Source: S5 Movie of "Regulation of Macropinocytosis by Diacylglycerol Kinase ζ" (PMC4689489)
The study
The authors stimulate mouse embryonic fibroblasts (MEFs) with the growth factor PDGF and ask whether DGKζ, an enzyme that converts diacylglycerol to phosphatidic acid, has a part in macropinocytosis, the uptake of fluid in large vesicles that form from ruffles of the plasma membrane.

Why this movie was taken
It is the control for a companion movie of YFP-tagged DGKζ. A live wild type MEF expresses YFP alone (green; not fused to DGKζ) and NMTD-mCherry (red), the palmitoylated membrane-targeting end of neuromodulin fused to mCherry, which targets plasma membrane and Golgi and marks ruffles and macropinosome membranes. Single merged panel; one of five deconvolved wide-field optical sections, 60x objective. Cells received 50 ng/ml PDGF-BB (printed as ηg/ml); by the methods, imaging began about four minutes later, so the clock's zero is probably not the moment of stimulation. The printed clock, read as min:s, runs from 00:00 to 07:15 over 30 frames, about 15 s apart. Scale bar 10 µm.

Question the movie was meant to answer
Where are YFP alone and the membrane marker found in the cell over time after PDGF, and how do their distributions compare?

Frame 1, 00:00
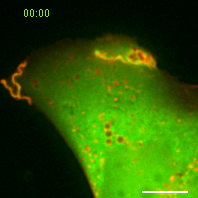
This fibroblast is already ruffling and has probably begun macropinocytosis, consistent with PDGF having been added some minutes before the clock's zero. PDGF receptors are known to signal through PI3-kinase, Rac and phospholipase C, driving actin polymerisation that pushes membrane into sheets; some curl into cups, close and pinch off as fluid-filled macropinosomes. DGKζ converts the diacylglycerol made by phospholipase C into phosphatidic acid, and the study asks whether it acts in this uptake. Here, unfused YFP shows where an untargeted protein goes, while NMTD-mCherry reports membrane.

NMTD outlines folded ruffles at the tip of the lamella and along the front margin, where they form loops around darker pockets, probably cups or newly closing vesicles. Deeper in, four vacuoles about 1.5 µm wide have NMTD rims and YFP-poor lumens, as expected of macropinosomes holding outside fluid, though their origin was not filmed. Smaller NMTD puncta are probably endosomes and other traffic.

YFP fills the cytoplasm, strong in the thick cell body and faint in the thin lamella. It also brightens both ruffles, to about three times its surroundings in the tip zigzag against five times for NMTD, and only slightly at the front. An upright fold stacks more cytosol in the light path, so this overlap need not mean recruitment. That is the baseline for judging YFP-DGKζ.

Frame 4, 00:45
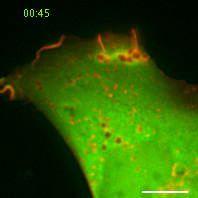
The fibroblast is rebuilding its ruffles within seconds, and the front fold is turning into a row of cups or young macropinosomes. By 00:15 one end of that fold has curled into a loop, and by 00:45 rounded, YFP-poor pockets up to about 2 µm wide, rimmed by NMTD, line the former ruffle. Curling folds probably fenced off outside fluid, but one optical section cannot show whether the pockets have sealed.

Two straight folds now run from this row to the cell margin. At the tip, the zigzag ruffle collapses while the lamella pushes outward, and a new ruffle rises along the neighbouring margin by 00:30. Such turnover fits Rac-driven actin assembly, though actin is unlabelled.

YFP traces both new folds, but only about 1.3 times above the adjoining lamella, where NMTD rises two- to two-and-a-half-fold. YFP is much brighter in the cytoplasm packed between pockets. This fits YFP following cytosolic volume, with a thin fold holding much membrane and a little cytosol. The four deeper vacuoles shift apart slightly without fusing.

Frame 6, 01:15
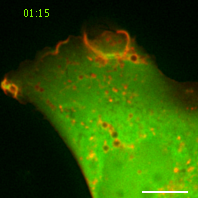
The two straight folds are bending into one large, open cup, while most of the smaller pockets behind them fail to last as distinct vesicles. The folds bow apart and join through the old ruffle at their base, and by 01:15 one has hooked over at its free end, so NMTD outlines a horseshoe about 9 µm wide, still open toward the cell margin. Actin pushing along a continuous rim could do this, as in PDGF-induced circular ruffles, but it has not closed.

Of the row of pockets, only one stays crisp: by 01:00 it has rounded, and its lumen darkens further by 01:15, leaving a vesicle about 1.5 µm wide, probably a sealed macropinosome. The others blur or shrink into NMTD-rich clumps, so many were probably cups that reopened or collapsed, unless they left the focal plane. At the tip, the ruffle curls into a small loop.

YFP draws the cup's arms as fine lines, about 1.4 times above the lamella where NMTD rises more than twofold, and is strongest at the base, where cytosol is probably thicker. An untargeted protein can therefore outline a cup. Three deeper vacuoles draw into line without fusing.

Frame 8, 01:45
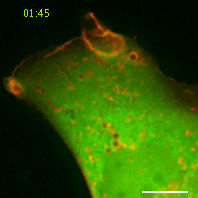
The fibroblast is drawing its open cup into an almost complete circular ruffle. The hooked arm grows across the mouth toward its partner by 01:30, and by 01:45 NMTD outlines an oval about 9 by 5 µm, with a small uncertain gap where the arms meet. It is probably not a sealed vesicle: YFP and NMTD puncta still show inside it, most simply as cytoplasm beneath an enclosed patch of surface, so closure overhead would still be needed to trap fluid.

Protrusion continues meanwhile. A thin, pointed sheet pushes several micrometres beyond the ring, and the neighbouring ruffle straightens and joins the cup's arm as the lamella fills out. The tip ruffle compacts around one pocket, whose YFP-poor lumen is ringed by NMTD.

The dark-lumened vesicle beside the cup keeps its size and crisp rim, strengthening the case that it is sealed. YFP dims at the cup's base but now outlines much of the ring, about 1.6 times above its surroundings against 2.3 for NMTD. It is very faint in the new sheet except along one folded edge. Folded cytosol explains this without any membrane binding. The deeper vacuoles crowd together but stay separate.

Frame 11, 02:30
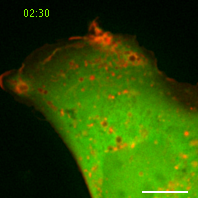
The fibroblast's circular ruffle contracts and crumples without leaving a large vesicle in this plane. The NMTD-outlined ring narrows from about 9 to 6 µm by 02:00, then its lumen disappears within another 15 s, and by 02:30 a compact knot of membrane sits at the margin. The ruffle probably folded down or broke up as its actin disassembled. It may have trapped fluid in vesicles too small or too high to see here, so failed closure is likely but unproven.

The lamella keeps spreading around the knot. Between knot and tip, its thin edge advances past the old ruffle, leaving it as a fold several micrometres inside. At the tip, the YFP-poor pocket moves inward by about 1.5 µm while a curved ruffle rises outside it; it may be a closing or closed macropinosome.

The knot holds YFP only about 1.4 times above its surroundings, against 2.2 for NMTD, as expected if membrane is packed with some cytosol. The neighbouring macropinosome remains intact. Deeper in, one of the four vacuoles abruptly loses its dark lumen between 02:15 and 02:30, leaving NMTD-rich material beside a neighbour that stays about 1.2 µm wide. Fusion of the two should have enlarged that neighbour, so shrinkage, collapse or loss of focus is likelier.

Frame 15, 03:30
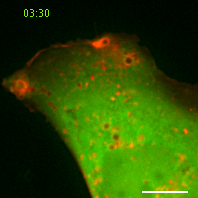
The fibroblast is pulling its ruffles inward, and one has rounded into a ring at the lamella tip. The curved tip ruffle folds back by 03:00 to make an NMTD-outlined loop nearly 5 µm wide, which tightens to about 2.5 µm by 03:30. YFP still shows inside, so this is probably a contracting circular ruffle with cytoplasm beneath it. Behind it, the older tip pocket darkens and travels about 2 µm inward during the minute, making it the better candidate for a sealed macropinosome.

The membrane knot compacts, and by 03:30 it contains a round, YFP-poor lumen about 1 µm wide with a bright NMTD rim. The collapsed ring may therefore have trapped a little fluid after all, making my earlier failed-closure reading less secure.

Between these sites, spreading stops: the old inner fold fades, and the margin lifts into a new ruffle and draws back by up to about 1 µm. The neighbouring dark-lumened vesicle shifts inward by almost 1 µm, intact. Deeper in, three vacuoles remain clear, with only a faint, NMTD-rich trace of the fourth. YFP rises to almost twice its surroundings in the compacting knot and also along the tip ring, less than NMTD in both, but is not raised appreciably on the macropinosome rim.

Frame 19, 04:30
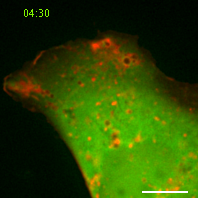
The fibroblast takes its tip ring apart and builds a new ruffle from the same site. The ring loses its lumen within 15 s and spreads into a diffuse NMTD-rich patch by 04:00; a smaller loop at the very tip lasts only around 03:45. By 04:30 this membrane trails inward as streaks, while a fresh arc edges the tip. The ring leaves no large vesicle, which supports a circular ruffle that collapsed, as I guessed.

The older tip pocket does travel on, over 1 µm further inward by 04:00. Its dark lumen then fades into NMTD-rich membrane behind two small YFP-poor vacuoles that were already there at 00:00. A macropinosome shrinking or flattening would do this, but so would a change of focus.

The knot loosens, but its small lumen persists for the minute and moves slightly inward, favouring a trapped vesicle. The neighbouring macropinosome stays intact. The margin between knot and tip retreats by roughly another 0.4 µm, and the marginal fold begins to separate from the thin edge.

Deeper in, NMTD puncta gather around two vacuoles that draw closer together. Both keep separate YFP-poor lumens, so they have not fused. YFP shows no enrichment on these membranes and almost none in the new arc.

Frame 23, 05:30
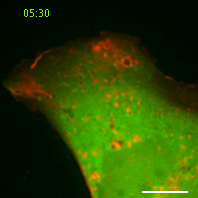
The fibroblast shifts from folding its membrane toward flatter spreading, though the tip forms another pocket. The fresh NMTD arc disappears from the tip's leading edge by 05:00, and a thin, YFP-poor sheet widens nearby, pushing the margin out by about 1 µm. On one flank of the tip, a YFP-poor pocket about 1 µm wide appears by 05:00 and darkens behind a wall rich in NMTD and YFP, probably a new cup or young macropinosome. Behind the spreading edge, the marginal fold becomes a sharper ridge. The collapsed ruffle's knot disperses, probably as its membrane folds relax, yet a small rimmed lumen remains. The neighbouring macropinosome keeps its size, and its NMTD rim looks more distinct.

Deeper in, the two crowded vacuoles pivot around each other but keep separate lumens. A third moves about 1 µm toward them, with NMTD puncta beside it. This probably reflects cytoskeletal transport and docking with endosomes, though neither is labelled.

YFP also fills the large oval beside these vacuoles, probably the nucleus, only slightly more dimly than cytoplasm, as expected for a small, untargeted protein that passes nuclear pores. It brightens in the ridge and in the tip pocket's wall, where cytosol is folded or squeezed, but not on the macropinosome rim.

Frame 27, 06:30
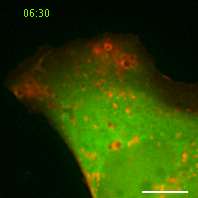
The fibroblast keeps flattening its lamella while two membrane pockets, one in the old knot and one at the tip, round up. The marginal fold forks by 05:45, then its NMTD signal weakens as a thin, YFP-poor sheet carries the nearby margin out by up to about 1.2 µm. Actin has probably shifted from holding up the fold to pushing this flat edge.

In the knot, NMTD traces a hook with a gap on one side until about 06:15, then a complete bright ring under 2 µm wide by 06:30. This could be a cup closing or a vesicle tilting into focus, so my reading that this lumen had been sealed since 03:30 now looks less secure. The tip pocket keeps a dark lumen as its wall wraps around more of it, again suggesting a cup rounding toward closure. The neighbouring macropinosome persists, with smaller NMTD-rimmed compartments still beside it; contact is not proof of fusion.

Deeper in, an NMTD punctum switches sides of one vacuole, probably endosomal traffic or vacuole rotation, and the crowded pair stays separate with NMTD concentrated between them. YFP is barely raised on the knot's ring, but outlines the tip pocket about 1.5 times above the thin lamella outside it, probably as cytosol crowded around the vesicle.

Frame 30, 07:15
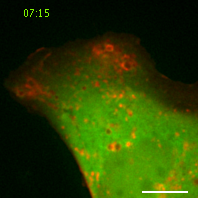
The fibroblast raises a fresh ruffle on its flattened front while an internal vacuole travels toward the nucleus. An NMTD-bright line appears by 06:45 along the edge of the sheet that had been advancing and strengthens by 07:15, parallel to the fading older fold. Outward spreading stalls there, so actin is probably lifting this edge again. At the tip, the diffuse membrane patch resolves into small loops, possibly new cups, while the older dark pocket on its flank persists with its wall drawn around it, probably a macropinosome if it has sealed.

The knot's ring persists, but its lumen widens and turns box-shaped, so whether it is sealed stays open. The neighbouring macropinosome keeps its rim and size.

Deeper in, the single vacuole moves about 1.5 µm toward the crowded pair as its NMTD punctum swings around it and separates. This favours endosomal contact without complete fusion, although brief content exchange cannot be excluded. The pair still has two lumens.

YFP stays low in the new ruffle and is not concentrated on the macropinosome rim, but still edges the tip pocket. Throughout the movie it follows cytoplasmic thickness, including that of bulky folds, while NMTD follows membrane: the baseline for judging YFP-DGKζ.

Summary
PDGF receptor signalling is known to drive Rac-dependent actin assembly, which lifts membrane into ruffles; some close around fluid as macropinosomes. This fibroblast was already ruffling at 00:00 and held four deeper, NMTD-rimmed vacuoles, probably earlier macropinosomes. By 00:45 its front ruffle had broken into cups, and one pocket became a persistent vesicle, distinct from 01:00 to 07:15. Two folds beside it formed a horseshoe by 01:15 and a nearly closed circular ruffle by 01:45, which collapsed by 02:30 into a membrane knot. A small lumen appeared there by 03:30, but its later reshaping leaves sealing uncertain. At the tip, an early pocket travelled about 4 µm inward between 02:00 and 04:00 before fading, a ring tightened by 03:30 and collapsed by 04:00, and another pocket persisted from 05:00. Thus small pockets lasted, while the largest folds left no large vesicle in this plane. After 04:30 the lamella mainly flattened, with brief new ruffles through 07:15. One of the four deeper vacuoles lost its lumen between 02:15 and 02:30; its neighbour did not enlarge, which argues against fusion but leaves shrinkage and focus open.

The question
YFP alone stays in the cytoplasm and probable nucleus throughout, bright in the thick cell body and weak in the thin lamella. NMTD marks ruffles, vesicle rims and internal puncta. The two overlap in many ruffles: YFP rises about threefold in the tip zigzag at 00:00, 1.4-fold in the cup arms at 01:15, 1.6-fold in the ring at 01:45 and nearly twofold in the knot at 03:30, each less than NMTD. YFP does not rise on internal puncta and scarcely on the macropinosome rim, so simple bleed-through is unlikely. YFP therefore most likely follows cytosolic volume, including cytosol stacked in folds. The localisation question is answered clearly for this cell, but one merged wide-field section cannot correct YFP for thickness. In the single YFP-DGKζ companion cell, a similar rough measure gives 1.4- to 2.1-fold in ruffles, overlapping this control. Ruffle brightness alone therefore cannot show recruitment; a ratio to a co-expressed free fluorophore could, an approach used for macropinocytic cups in macrophages (PMC4310286). This movie does not test DGKζ function.

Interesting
Ruffling recurs at a few places, especially the tip, which makes a zigzag fold, a ring, two pockets and later small loops. Local receptor signalling or retained actin regulators could prime these sites. The recurrence is clear, the cause speculative. Imaging a PIP3 or active-Rac sensor with actin would test it.

Two deeper vacuoles stay crowded but distinct from 05:30 to 07:15, with NMTD concentrated between them. This could be a tethered contact before fusion, or simply overlapping membranes or a trapped endosome. I am fairly confident of the arrangement, not its meaning. Fast 3D imaging with Rab5 and Rab7, plus a fluid tracer in one vacuole, would reveal tethering or content mixing.

YFP falls in the outer front lamella, leaving a sharper boundary with the cell body by 07:15. Nuclear YFP drops by about a quarter, probably through bleaching, but after scaling to it the boundary still steepens by about a quarter. The lamella may be thinning as ruffling subsides; I am moderately sure. Confocal height measurements with a volume dye and an unstimulated control would test this.

